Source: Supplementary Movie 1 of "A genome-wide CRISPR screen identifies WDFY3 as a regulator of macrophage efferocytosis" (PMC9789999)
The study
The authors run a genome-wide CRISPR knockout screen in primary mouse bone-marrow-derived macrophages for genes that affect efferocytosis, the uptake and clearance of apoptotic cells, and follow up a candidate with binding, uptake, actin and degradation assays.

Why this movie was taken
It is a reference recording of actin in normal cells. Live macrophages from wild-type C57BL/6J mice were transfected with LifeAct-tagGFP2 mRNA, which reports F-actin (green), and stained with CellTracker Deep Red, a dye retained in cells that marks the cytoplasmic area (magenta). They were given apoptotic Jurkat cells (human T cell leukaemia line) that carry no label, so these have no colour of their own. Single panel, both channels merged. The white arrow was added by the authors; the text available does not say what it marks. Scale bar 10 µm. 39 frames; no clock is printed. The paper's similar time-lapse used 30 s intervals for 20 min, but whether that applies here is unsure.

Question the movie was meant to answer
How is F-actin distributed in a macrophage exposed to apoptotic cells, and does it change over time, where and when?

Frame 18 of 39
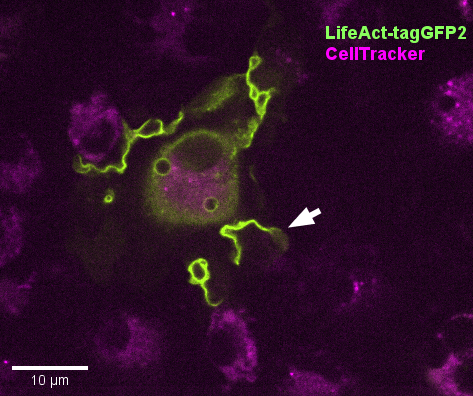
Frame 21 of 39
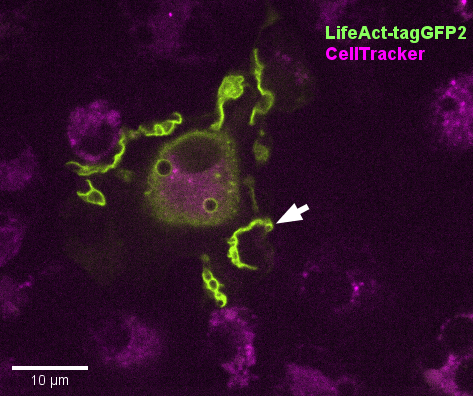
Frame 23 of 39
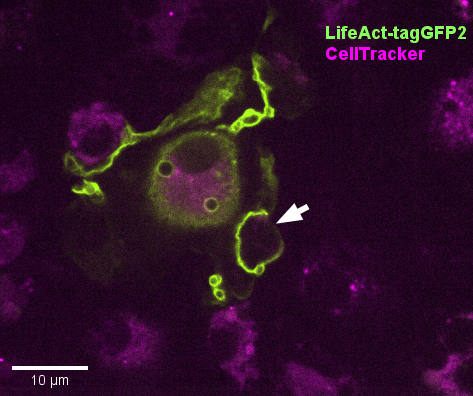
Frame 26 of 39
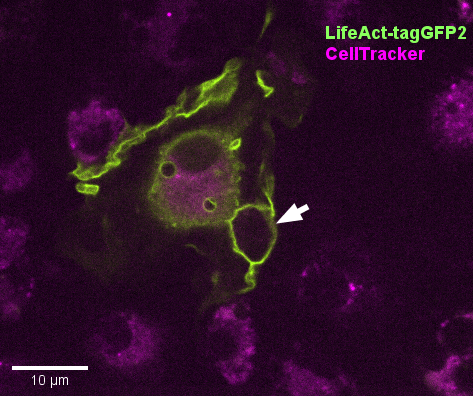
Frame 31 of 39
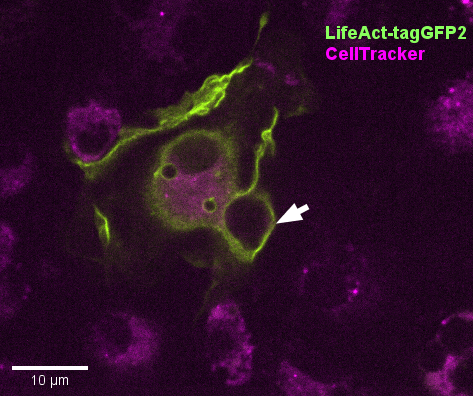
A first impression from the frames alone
Transient, possibly repeated F-actin brightening on one pre-existing vacuole, with a bright bar in frame 26. Seen: the lower vacuole's rim is weak early, clearly brighter around frames 21-24, dim in 25, bright with a bar across it in 26, weaker in 27-29, and moderately bright again around 30-32. The upper vacuole, in the same cytoplasm, does not follow this pattern. Known: transient actin coats ('flashes') occur on some phagosomes in macrophages and can deform their contents. Inference: this vacuole may be an older phagosome or macropinosome re-acquiring actin in pulses, and the bar may be a fold or septum formed under squeezing. It overlaps with cup formation, so a shared signal is possible, but one vacuole cannot show that. Frame 25 looks softer across the cell, so part of the flicker may be focus.

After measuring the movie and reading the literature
One vacuole's actin coat brightens, blinks, then fades
In one macrophage eating a dying cell, one of two small internal vacuoles roughly doubles its excess actin signal for about eight minutes, and the apparent 'pulse' is a single frame in which both vacuoles lose their actin rims while signal rises around the nucleus, for a cause not yet tested.

What is missing comes first: no z-stack, calcium reporter, membrane marker or second cell is available, so cause and vacuole identity are untested. Everything below is one cell, two vacuoles, one time-lapse.

Two small round vacuoles sit in this macrophage from the first frame while it engulfs an unlabelled apoptotic cell. The first reader reported that the lower one flickers with F-actin, perhaps in pulses, and that a bright bar crosses it in frame 26.

The brightening is real in 1 of 2 vacuoles. Relative to adjacent cytosol the lower rim sits at 1.49 for 17 frames, rises over about three frames to 1.93, is 1.85 from frame 26 to 33, then falls to 1.37. It begins as a patch in frame 18 and becomes a ring. The upper vacuole slowly declines. At 30 s per frame this is one coat lasting about eight minutes. Against it, the noisy CellTracker edge of this vacuole was already slightly smaller from frame 15, so a small axial shift keeps a probability near 0.25.

The pulsing is not local. The only deep gap is frame 25, shared by 2 of 2 vacuoles. Whole-field defocus fails: CellTracker and the nucleus are unchanged while perinuclear LifeAct goes 42.8, 65.2, 42.5. The pattern resembles a calcium-mediated actin reset, and macrophages show calcium oscillations early in efferocytosis. But the link is inference. The fixed cortex box fell only from 71.1 to 67.7 and did not recover, the cup dimmed by about 16% and the ruffles dipped, and a focus jump confined to the green exposure remains about as likely (0.4 against 0.45).

The bar, seen in 1 of 39 frames, spans the dark lumen with a dim old rim outside it, and that side is flattened afterwards. An infolded wall is the best guess; an overlying fold is possible. The ring later looks smaller, but the CellTracker radius does not confirm shrinkage.

The source paper uses the movie only for the arrowed cup and its actin loss. Fig. 2, Fig. 7 and Supplementary Note 2 do not discuss the vacuoles or frame 25. Its other movie is a fixed z-stack and cannot test this. The nearest paper opened is PMC2920849, on actin flashes on macrophage phagosomes. What remains new is one unmarked, pre-existing vacuole re-coating during uptake of another target: a new case of a known kind. Frame 25 is a lead worth fast z-stacks with a calcium reporter.

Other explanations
1. Axial shift or tilt of the lower vacuole explains the brightening: about 0.25. For: one plane, both rims can vanish in one frame, smaller CellTracker edge radius from f15. Against: that change precedes the rise at f18, the upper rim is flat over f17-20 (2.11 to 2.13), cytosol is flat, and CellTracker lumen depth shows no step.
2. F25 is a z-jump or fault confined to the green exposure: about 0.4. For: one frame, crisp nuclear edge, darker lumens, small change in the fixed cortex box, dip in one CellTracker radius. Against: CellTracker mean and correlation unchanged, lamella unchanged, nucleus unchanged while perinuclear green rises by half.
3. True repeated local flashes: about 0.1. Against: the only deep gap is shared by both vacuoles. For: the minor dip in f27-29.
4. Signal spilled from the cup: about 0.05-0.1. The cup rim is separated from the vacuole at f20-24. A causal link to cup growth is untested.
5. Bar is an overlying cortical fold: about 0.3. It ends on the vacuole outline with a dim ring beyond, but one frame cannot settle it.

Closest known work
Nearest for the vacuole: PMC2920849 (opened), transient, repeated actin flashes on Cryptococcus phagosomes in macrophages, including LifeAct in primary human macrophages; rare on latex beads. Same: transient coat on an internal phagosome. Differs: fungal cargo, hours-long. It cites Yam & Theriot 2004 and Liebl & Griffiths 2009 (not opened).
Nearest for frame 25: PMC5140269 (opened), calcium-mediated actin reset; cortex to ER/perinuclear and back within minutes, many lines including haematopoietic. Differs: induced stimuli; passages read contain no efferocytosis and no vacuole coats.
PMC7744523 (opened): actin rebuilt round phagosomes in Syk-knockout cells. Differs: knockout, newly internalised cargo.
PMC8590015 (opened): actin coat and squeezing on nascent macropinosomes. Differs: newly formed, not pre-existing.
PMC9203271 (opened): osmotic macropinosome shrinkage; no actin coat in passages read.
PMC9184625 (opened): cytosolic Ca2+ oscillations (about one per 49 s) in BMDMs during early efferocytosis; no live actin in passages read.
Left as new: one unmarked vacuole, present from frame 1 in a primary macrophage, re-coating during uptake of another target; and, if real, a reset-like frame stripping two vacuole rims.

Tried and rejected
Repeated local pulses: rejected, the deep gap is f25 and affects both vacuoles.
Whole-field defocus for f25: rejected, CellTracker image and summed green unchanged; green-only jump not excluded.
'Nucleus rises 50%': rejected, the box lay on cytosol; corrected in a check.
Strong cortical loss as a number: withdrawn; the fixed box fell only 5% and did not recover, so the ratio mostly reflects the perinuclear rise.
Full sparing of cup and ruffles: narrowed, both dipped somewhat.
Real shrinkage: not shown, CellTracker radius disagrees and is contaminated by the new phagosome.
Neighbour-sharpness steps at f11, 21, 33: not used, the crop contains the moving arrow.
Rim-to-cup ray distance: not used, the ray hit other cup segments.
Saturation: not a factor in the lower rim.

